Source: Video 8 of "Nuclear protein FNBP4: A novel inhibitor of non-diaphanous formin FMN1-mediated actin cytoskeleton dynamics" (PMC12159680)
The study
The authors use purified proteins to test whether formin-binding protein 4 (FNBP4) affects what the formin FMN1 does to actin. Their earlier work described binding between the WW1 domain of FNBP4 and the FH1 domain of FMN1.

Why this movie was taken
It is one condition in a set of TIRF microscopy actin nucleation assays comparing actin alone with actin plus FMN1 and/or FNBP4 fragments. There are no cells. Actin purified from rabbit muscle (2 µM monomer before dilution into imaging buffer) was mixed with 50 nM FH1-FH2 FMN1 (mouse) and 400 nM ΔWW1 FNBP4 (human, fragment lacking the WW1 domain), which had been preincubated together. Rhodamine-phalloidin labels actin filaments, shown white on black. Single panel with the condition printed above; poly-L-lysine-coated coverslip, 100x objective, room temperature. One image every 10 s for 10 min (61 images); printed clock 00:00 to 10:00 (min:s). Scale bar 10 µm.

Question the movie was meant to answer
How do the number and length of actin filaments change over 10 min when FH1-FH2 FMN1 and ΔWW1 FNBP4 are both present?

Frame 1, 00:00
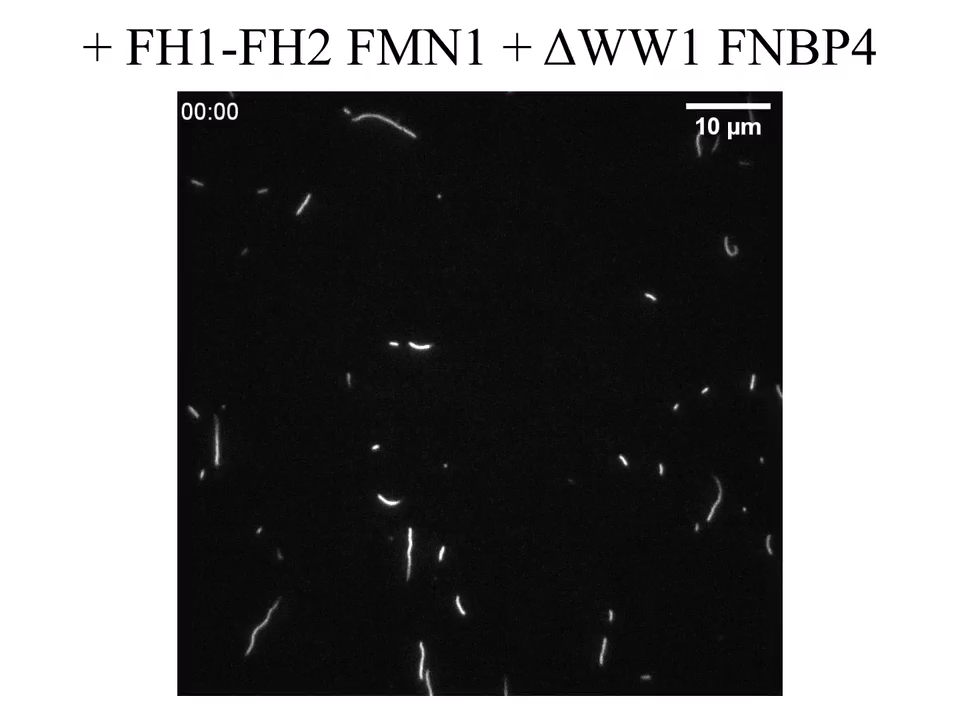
Actin monomers here are assembling into filaments without any cell, and rhodamine-phalloidin reveals the filaments held near the coverslip. Spontaneous assembly is slow because actin dimers and trimers fall apart. In other work, formin FH2 dimers stabilise these nuclei and then stay on the growing barbed end. The proline-rich FH1 domain normally feeds that end with profilin-actin, but no profilin is listed here, so FH2-driven nucleation is probably the main activity tested. FNBP4 is known to contact FH1 through WW1. Removing WW1 asks whether the rest of FNBP4 can still alter FMN1: if WW1 is essential, filaments should accumulate much as with FMN1 alone; if other regions act, number or growth should differ.

Assembly has already begun at 00:00. Roughly 45 separate filaments are scattered sparsely, most only 1–3 µm or near-point-like, alongside a few of about 6–9 µm. This spread could come from different starting times, annealing or breakage, or from filaments of which only part lies on the surface, so visible length need not show a filament's age. Dimmer filaments may lie farther from the surface or carry less phalloidin. FMN1 and FNBP4 are unlabelled, so this frame cannot show which filaments FMN1 nucleated. Phalloidin also stabilises filaments, so disassembly will be under-reported.

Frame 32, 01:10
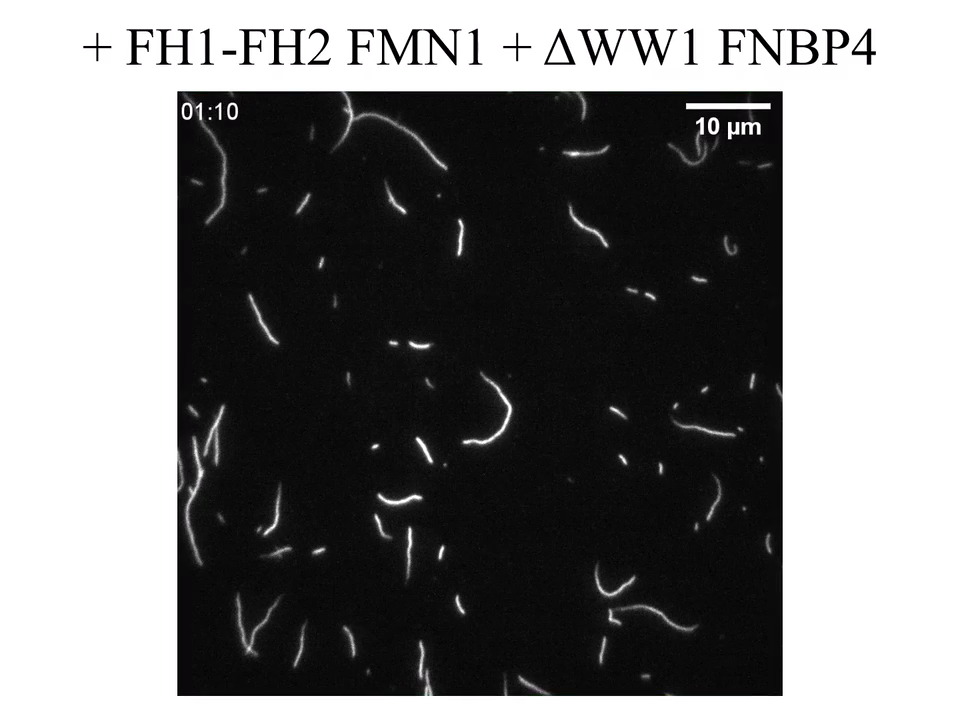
Filaments are accumulating on the coverslip, rising from about 45 to roughly 75, and their total visible length about triples, but much of this gain is probably capture of filaments that formed in solution rather than monomer addition in view. One filament shows about 2 µm at 00:10, 5 µm at 00:20, 12 µm at 00:30 and 13 µm at 00:40, lengthening from one end, then stays the same to 01:10. Another has only about 2 µm down at 01:00 and about 11 µm at 01:10. Bare barbed ends at 2 µM actin are known to add only about 0.6 µm in 10 s, so these filaments are more likely being zipped down onto the positively charged poly-L-lysine. Rapid annealing fits less well.

Many filaments attached at 00:00 keep their length, suggesting that surface pinning, low free monomer or blocked ends limits growth. Visible length therefore reflects how much of a filament has adhered. The rising number is compatible with FMN1 nucleation despite ΔWW1 FNBP4, but testing that needs the companion conditions.

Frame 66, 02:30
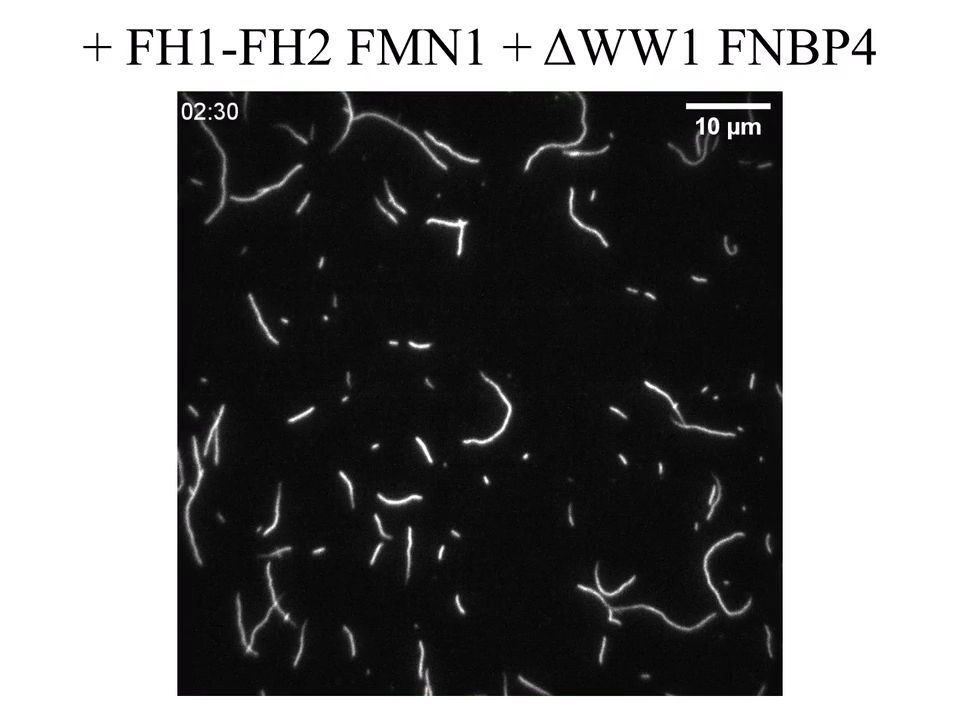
Filaments keep accumulating, from about 75 to roughly 85–90, and most still seem to reach the surface already assembled. A point contact at 01:20 is a straight filament of about 3 µm at 01:30. The filament entering at the upper edge gains several micrometres by 01:30, then stops.

The clearest case is a large loop being laid down from one end: about 5 µm is attached at 01:40, 10 µm at 01:50, almost no more at 02:00, 14 µm at 02:20 and 17 µm at 02:30. That averages about 2.4 µm in 10 s, four times the bare barbed-end rate, and the steps are uneven, so zipping of an existing filament fits better than elongation. The tip of the long filament beside it also moves in a single step, about 2.5 µm between 01:10 and 01:20, then holds still, which is not steady growth either. Most filaments already attached keep their length.

The new Y- and L-shaped contacts are probably chance overlaps: arms arrive as separate filaments, and neither FMN1 nor this mix supplies an Arp2/3-like branching factor. Continued supply from solution is compatible with FMN1 nucleation alongside ΔWW1 FNBP4, but landing rate also depends on adhesion.

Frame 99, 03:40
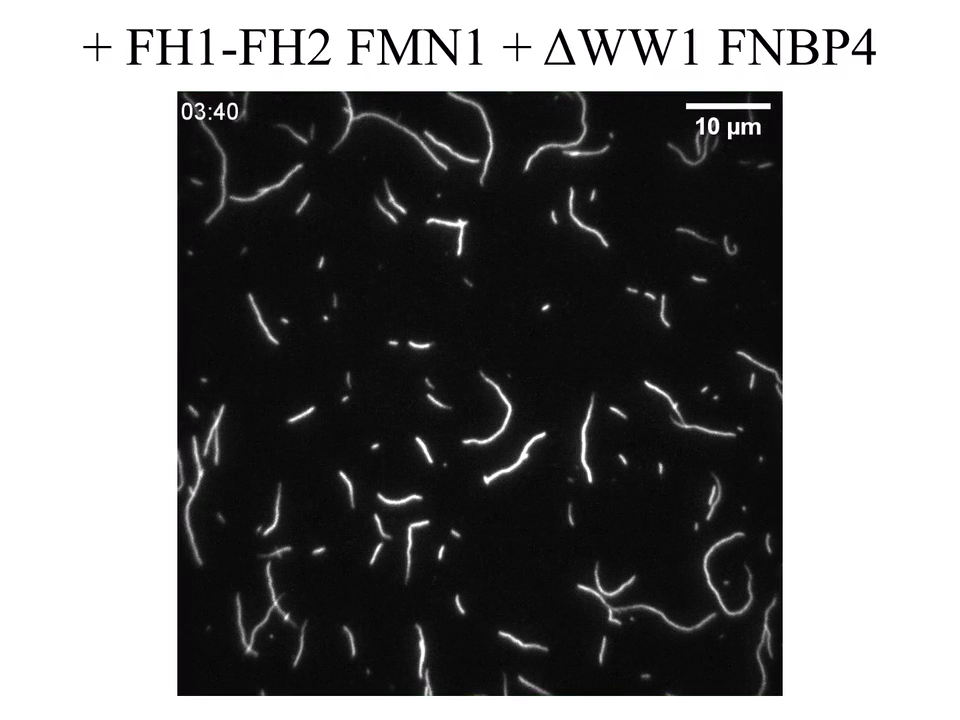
Filaments are still arriving from solution, and the surface population rises from about 85–90 to roughly 100. The largest single landing is near the upper edge, where a filament of about 13 µm goes down between 02:50 and 03:00. Two near the field centre show the likely landing process. At 03:30 they appear as pieces about 4 and 2 µm long; by 03:40 they span about 9 and 10 µm, each lengthening from one end while the other stays put. Adding 8 µm in 10 s would need roughly 300 subunits per second, more than ten times the known barbed-end rate at 2 µM actin. Probably, one part of a long filament binds poly-L-lysine, then thermal motion brings the rest down.

The large loop also gains a last 4 µm by 02:40, reaching about 21 µm, then stops. An abrupt halt of this kind is expected when the free tail runs out; an elongating end would have kept adding subunits.

Most attached filaments remain unchanged. The supply of long filaments shows that assembly in solution was productive with FMN1 and ΔWW1 FNBP4 present, but not how many FMN1 nucleated.

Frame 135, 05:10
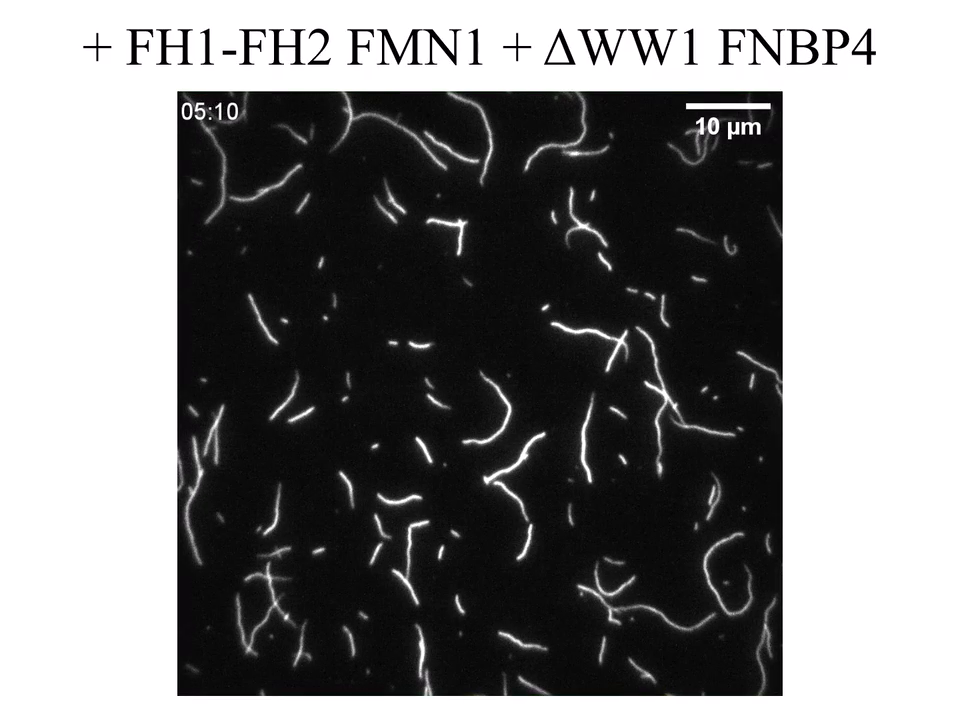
Filaments assembled in solution keep settling onto the poly-L-lysine, and roughly ten more bring the surface population to about 110. Two show adhesion progressing along a filament. One starts at 03:50 on a short dash that had been attached since the start, has about 8 µm down by 04:00, then runs on in the same direction across an attached filament until roughly 18 µm is down at 04:20; a second filament joining at the crossing cannot be excluded. Another extends about 1.5 µm from 04:30 to 04:40 and nearly 4 µm in the next 10 s, then stops. Formin-bound or free barbed ends should add subunits at a nearly steady rate, so this fast, uneven extension strengthens the zipping interpretation.

Many newcomers cross or touch attached filaments. Some formins can bundle actin, but these filaments meet at wide angles without merging side by side, so chance overlap or loose entanglement is likelier.

Earlier arrivals still barely lengthen. The solution clearly still holds long filaments with FMN1 and ΔWW1 FNBP4 present, but the rising count cannot distinguish continuing nucleation from delayed capture.

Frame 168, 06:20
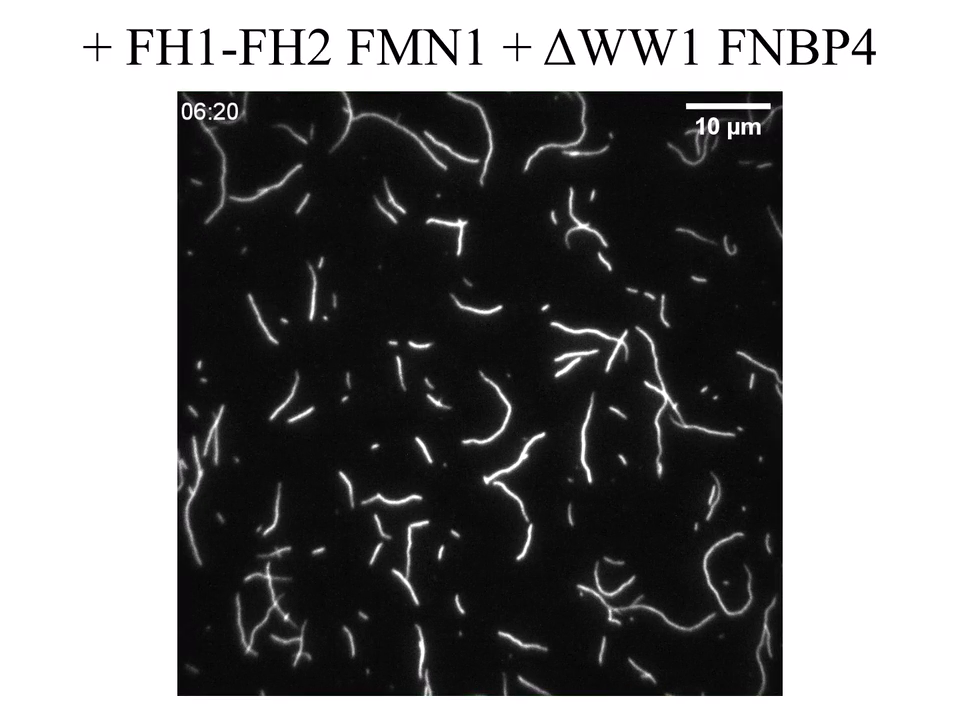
Filaments that assembled in solution keep settling onto the poly-L-lysine, but more slowly than at the start: about eight arrive in 70 s, compared with roughly 30 in the first 70 s. Bare surface remains plentiful, so crowding is an unlikely cause. Probably the solution near the coverslip is being depleted of filaments; slowing nucleation could contribute.

New filaments of about 6 and 4 µm are present by 05:40, the longer one having been half down at 05:30. A curved one touches down as a point at 06:10 and has 7 µm attached at 06:20, so a single anchored spot is quickly followed by the rest of the filament. One of two adjacent newcomers adds about 2 µm from 06:00 to 06:10, then stops, again fitting zipping. An attached filament gains a dimmer, angled segment of nearly 2 µm between 05:40 and 05:50; a second filament landing against its end or a loose tail coming down are both possible.

Other attached filaments keep their length, giving no sign of sustained growth from FMN1-bound ends at the surface. Any ΔWW1 FNBP4 effect on nucleation still needs the companion conditions.

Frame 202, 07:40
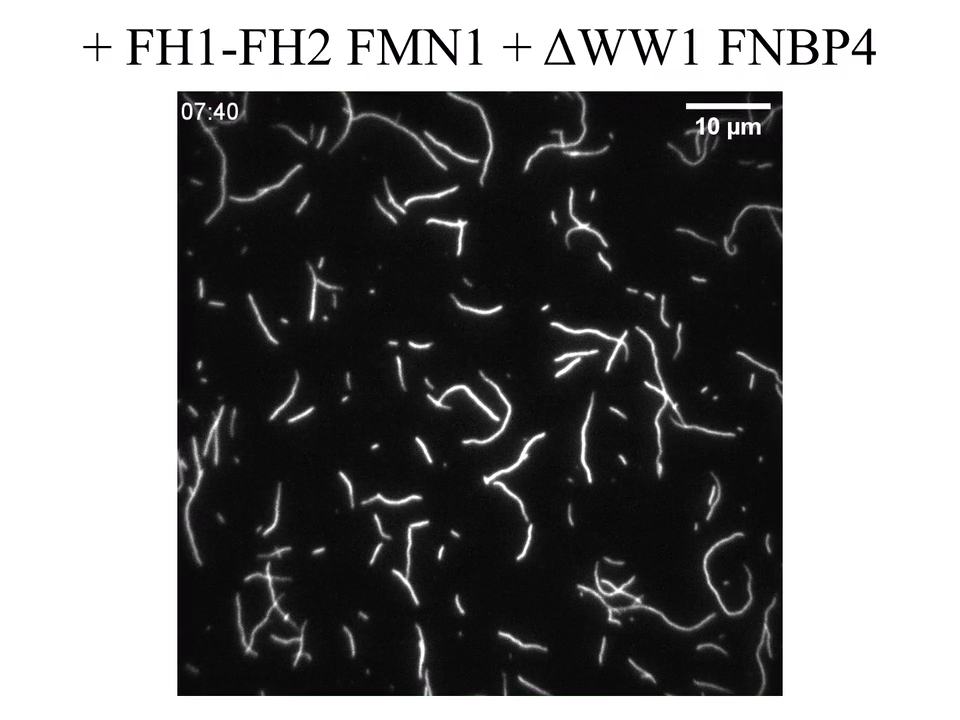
Filaments that assembled in solution are still settling onto the poly-L-lysine: about a dozen arrive in 80 s, bringing the surface population to roughly 130. That is close to the previous interval's pace and still several times slower than in the first 70 s, so capture has slowed without stopping. Partial depletion of filaments near the coverslip remains a probable reason.

A curved filament shows the landing in steps: a spot on an attached filament at 06:20, an arc of several micrometres at 06:30 and about 9–10 µm at 06:40, then no change. Another shows about 4 µm at 07:20 and 8 µm at 07:30, then stops, as zipping predicts. Near the right edge, a filament comes down toward the small attached hook over 07:10–07:30 and meets it; the hook may be its already anchored end, or a separate filament.

The new Y-shaped contact gains an arm of 3–4 µm between 07:00 and 07:10, too fast for monomer addition, so it is probably a landing rather than a branch. Filaments attached earlier barely lengthen, so continued supply shows a lasting pool of filaments, but not whether FMN1 is still nucleating alongside ΔWW1 FNBP4.

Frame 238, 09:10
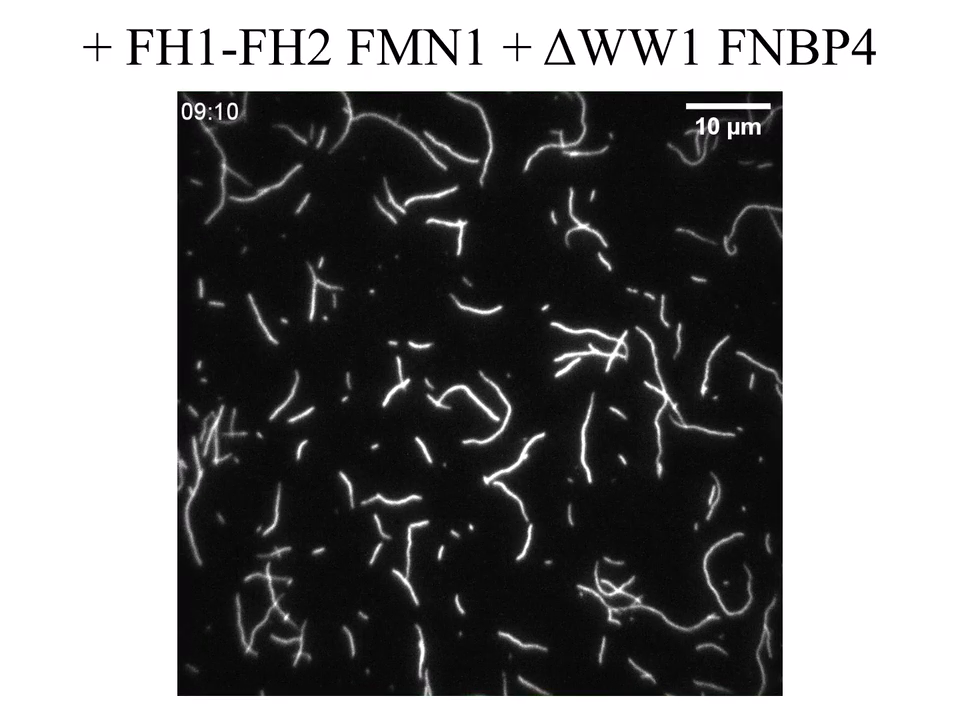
Filaments that assembled in solution are still settling onto the poly-L-lysine. Roughly ten arrivals in 90 s bring the surface population to about 140, at a rate similar to the last two intervals. A filament of about 4 µm is down by 08:40, touching the end of an attached one, and keeps its length through 09:10. A curved one of about 7 µm and another lying across the central cluster land between 08:50 and 09:10.

The 2 µM actin is the concentration before dilution, so the elongation rate used earlier, about 0.6 µm in 10 s, is an upper limit; that makes landing still the better explanation for these sudden lengths. It also means weak growth at the surface could simply reflect little free monomer. Many formin FH2 domains slow barbed-end growth without profilin, so static filaments do not rule out FMN1 on their ends. Whether ΔWW1 FNBP4 restrains FMN1 still cannot be read from this condition alone.

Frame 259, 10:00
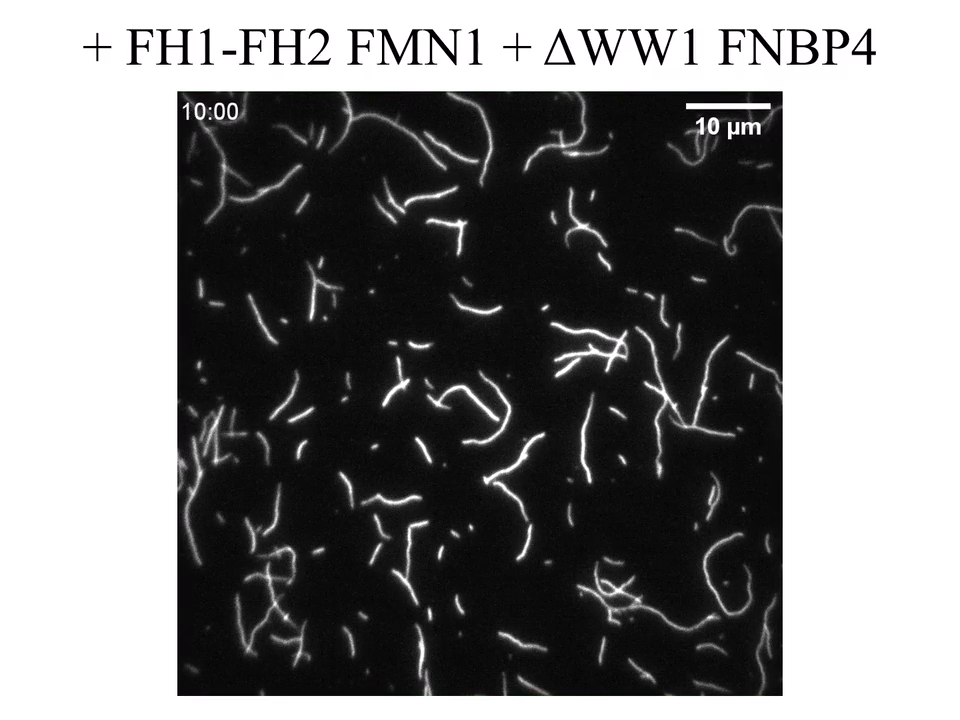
Filaments assembled in solution keep settling onto the poly-L-lysine to the end: about five or six arrive in 50 s, similar to recent intervals, bringing the surface population to roughly 145. A point contact at 09:10 becomes a filament of 3–4 µm by 09:20. Beside the long filaments on the right, one already attached gains about 4 µm in the same 10 s, reaches its neighbour and then stops. That is several times the upper limit for monomer addition, so a loose tail probably zipped down. A hooked filament also lands between 09:50 and 10:00.

Over 10 min, visible filaments increased about threefold and their total attached length about sixfold or more, yet filaments attached at the start that can be followed alone gained a median of only about 0.1 µm, and almost none detached. The rise therefore mostly records capture, not nucleation in view. Productive assembly despite ΔWW1 FNBP4 is compatible with active FMN1. Whether losing WW1 relieves inhibition requires comparing counts with actin alone, FMN1 alone and WW1-containing FNBP4.

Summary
Actin monomers assemble without cells, and rhodamine-phalloidin reveals and stabilises the filaments. In other work, formin FH2 domains stabilise actin nuclei and stay at barbed ends; FNBP4 contacts FMN1's FH1 domain through WW1, which is missing here.

At 00:00 about 45 filaments are attached, mostly 1–3 µm long or shorter with a few of 6–9 µm. Attachment is fastest early: about 75 by 01:10, when several filaments already exceed 10 µm, and 85–90 by 02:30. It then slows, reaching about 110 by 05:10, 130 by 07:40 and 145 by 10:00. Separate new arrivals fall from about four per 10 s in the first 70 s to fewer than one after 05:10.

Most filaments probably assembled in solution and then zipped down onto poly-L-lysine. Many start as a point or short piece, gain 2–8 µm within 10 s in uneven steps, faster than monomer addition allows, then stop. Most attached filaments keep their length, with no clear shortening and almost no detachment. Contacts and tangles accumulate, more likely by chance overlap than branching. FMN1 and FNBP4 are unlabelled, so their actions are inferred.

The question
With both proteins present, visible filament number rises about threefold, from roughly 45 at 00:00 to 145 at 10:00 (by eye; touching filaments blur the late count). Total attached length rises more, from about 0.1 to 0.7 mm in the field, two-fifths of it by 01:10 and four-fifths by 05:10. The length range widens to include many filaments of 5–10 µm and some of 15–20 µm, while short ones persist.

Both measures include capture from solution, so nucleation and elongation rates cannot be read directly. The companion movies give the context. At 10:00, attached length per 1000 µm² is about 135 µm here, 120 µm with FMN1 alone, 20–35 µm with actin alone or ΔWW1 FNBP4 alone, and 30–45 µm with FMN1 plus WW1-containing WW1-WW2 FNBP4. ΔWW1 FNBP4 therefore shows no sign of restraining FMN1, as expected if WW1 is needed for inhibition. This rests on one field per condition, and this field already carried more filaments than the FMN1-alone field at 00:00.

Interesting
1. Short attached filaments, including a pair near the centre, keep their length from 00:00 to 10:00; of 33 that could be followed alone, the median gain was about 0.1 µm, although a bare barbed end at 2 µM actin could have added tens of micrometres. Formin-slowed ends, little free monomer or surface pinning could explain this. The stasis is clear; the cause is not. Adding fresh, differently labelled actin, with labelled FMN1, would show which ends can grow.

2. One curved filament below the centre measures about 3 µm at 00:00, 5 µm from 00:10 to 05:40, and 7 µm from 05:50 onward, extending first from one end and then the other. Each gain happens within a single 10 s step, so steady elongation is unlikely. Zipping of loose tails, end-to-end landing or annealing could do this; I favour zipping, with moderate confidence. Two-colour filaments and faster imaging would separate them.

3. Hooks and loops bend within a micrometre or a few, although actin's known persistence length is about 10 µm or more. Multipoint adhesion probably freezes bends made during landing. Tight hooks and rings also appear with ΔWW1 FNBP4 alone, so FMN1 is not required for them; bending induced by FNBP4 is not excluded. Varying poly-L-lysine density would test adhesion.

